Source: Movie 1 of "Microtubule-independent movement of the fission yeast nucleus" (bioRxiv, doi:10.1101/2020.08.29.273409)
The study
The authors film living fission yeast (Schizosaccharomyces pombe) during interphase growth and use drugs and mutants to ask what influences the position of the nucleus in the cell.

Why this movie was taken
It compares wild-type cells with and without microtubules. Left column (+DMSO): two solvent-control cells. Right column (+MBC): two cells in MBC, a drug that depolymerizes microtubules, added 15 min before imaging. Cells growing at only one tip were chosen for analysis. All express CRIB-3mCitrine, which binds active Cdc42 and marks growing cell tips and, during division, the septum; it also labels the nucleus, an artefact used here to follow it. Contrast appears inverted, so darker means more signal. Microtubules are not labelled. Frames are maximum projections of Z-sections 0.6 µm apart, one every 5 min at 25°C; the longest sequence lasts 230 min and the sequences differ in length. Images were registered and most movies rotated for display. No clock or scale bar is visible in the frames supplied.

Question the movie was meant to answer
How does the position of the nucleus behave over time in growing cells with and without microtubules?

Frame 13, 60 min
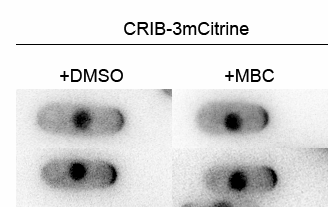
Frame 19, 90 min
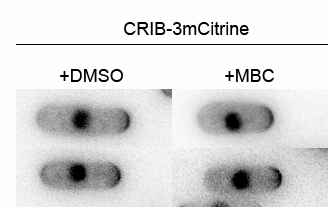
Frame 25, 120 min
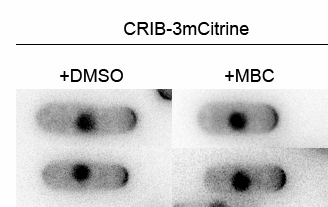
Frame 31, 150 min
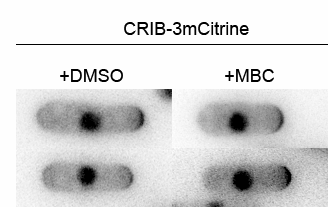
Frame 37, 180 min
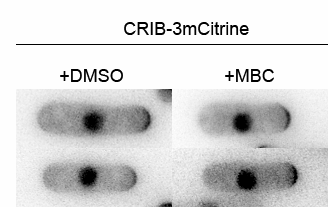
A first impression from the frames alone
Without drug-sensitive microtubules, one nucleus advances in long pauses and three short steps while the tip grows steadily. Seen across the sheets: the nucleus stays nearly still until about 55 min, moves tipward at 55-65 min, then creeps very little between about 85 and 150 min. It advances again at 150-170 min, almost holds until 220 min, and makes a last step by 230 min. By eye, each step is a few percent of cell length, and together they make up most of its net advance. The CRIB-marked tip extends through the pauses. Earlier notes treated the late jumps as isolated events, but the full sequence looks like stick and step. Evenly shared growth would give a smooth advance. Inference: a tether or friction holds the nucleus until an intermittent pull, perhaps from actin cables linked to ER or nuclear envelope, exceeds it. The upper MBC nucleus moves more gradually, so this may be a property of one cell.

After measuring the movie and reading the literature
Nucleus drifts unevenly, but steps are unproven
In one fission yeast cell treated to remove its microtubules, the nucleus does follow the growing tip unevenly, with slow stretches and faster spells, but this single track cannot show whether it is held and released in steps or simply drifts while wandering.

What is seen, in one cell: the nucleus of the lower MBC cell gains 20.2 px (about 2.7 µm), and the three windows named by the first reader carry 67% of that in 17% of the time, while the tip grows at 21-28 nm/min until the last ten minutes. The added-noise tracking error is 0.02 px, and nuclear moves do not follow the old end (r = 0.03) or the tip (0.07), so registration is not the cause.

What is untested: the cause. Neither actin nor ER is imaged, frames are five minutes apart, and no null of drift plus confined wandering was run.

The steps are less clean than described. Nearly half of the first reverses in the next frame. The second is a twenty-minute spell. The third is almost all one increment in the final frame, so its permanence is unknown.

The reader reasoned that uneven advance implies holding and pulling. It need not. A fitted drift plus free random walk puts a median 55% of the advance in its best three windows (p = 0.21), and on this measure 0 of 8 moving MBC cells exceed it. Smooth drift with independent noise is rejected here and in 6 of 7 readable cells in all.

Several measurements go the other way. A stricter test gives p = 0.06. Displacement variance rises only 2.8-fold over an eight-fold lag, so the free walk may be too permissive a null. Length-matched bursts here (3.2 px) exceed those of four MBC cells with defective actin cables that move little (1.5-2.0 px). Skewed increments appear in 4 of 7 readable cells, though in this one only through the last frame. The test would also miss most sharp single-frame steps.

So biased wandering, probably confined, is my best guess (about 60%), with hold-and-release at about 18%; the data cannot settle it.

The paper plots this cell's kymograph in Fig. 1E, where the unevenness can be seen, but measures net velocity only. It reports stalls and sudden moves for myo52Δ cells in MBC, and its first model already rests on random fluctuations biased up an actin gradient. The nearest paper opened is its own journal version; a mitotic-arrest study differs in stage and formin. What is left as new is a measured irregularity in one cell.

Verdict: the uneven advance is real, discrete steps are unproven, and the tether-and-pull mechanism is untested. The useful experiment is tracking at one-minute intervals or faster in many MBC cells, continued through mitotic entry, with actin cables and ER labelled.

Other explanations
1. Tether or friction released by intermittent actin/ER pulls (first reader), about 18%. For: larger bursts than in the four little-moving cells, skew in 4 of 7 cells. Against: step 1 half reverses, step 2 is gradual, window share 0 of 8. Power: simulated window-long ramps were detected in 100% of runs, single-frame steps in only 20-36%, and no added diffusion was simulated. Sharp steps are not excluded; mechanism untested.
2. Smooth drift plus independent frame noise, under 5%: p<0.005 (0 of 200 simulations). The null's noise was estimated from the track and may be low, but increment autocorrelation is -0.13, not the -0.5 pure frame noise gives.
3. Registration shift, under 5%: correlations 0.03 and 0.07.
4. Last jump only: an end-of-interphase event such as mitotic entry, about 10%. For: area and brightness peak; the upper cell's last increment ranks 2 of 41. Against: last increments in 24 cells range from z -2.2 to +4.2, and no division is shown.
5. Residual microtubules, unlikely: all 10 DMSO cells have increment SD of 1.2 px or more; 11 of 12 MBC cells other than erratic myo52Δ are below 1.2. Microtubules are not labelled in this movie.

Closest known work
Nearest, opened in search passages: PMC8015250, the journal version of the source. Same: cell, kymograph, tip-directed movement without microtubules, fluctuation-driven model. Left as new: only a measured description of how uneven the advance is in this one cell.
PMC7814194, opened in passages: actin-dependent nuclear displacement in mitotically arrested fission yeast. Same organism and actin link; differs in cell-cycle stage, in For3 being dispensable, and in being displacement off-centre rather than tip-following.
Seen as abstracts only: PMC2605553, PMC6829894, PMC9120458. No paper found on stepwise interphase nuclear advance in fission yeast without microtubules.

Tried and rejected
Early tracking runs failed (wrong panel bounds, then a saturated nucleus defeating the centroid). A threshold-outline centroid was used from a check and agreed with a smoothed-peak estimate. Old-end tracking failed in myoVΔ cell 2 and tip tracking in for3-I930A MBC cell 2 (neighbouring cells), so nuclear x was used. The position as a fraction of cell length falls in slow stretches and recovers in the named windows (-0.05, +0.04, -0.02, -0.03, +0.03, -0.03, +0.03); it nets near zero, so it gives no usable share. My earlier statement that rising variance with lag supports a free random walk was withdrawn: the rise is too shallow. Wild-type MBC cells with nuclei displaced by centrifugation: the tipward one drifts with RMS 0.88 px and burst 2.3 px; the other barely moves (0.43, 1.4).

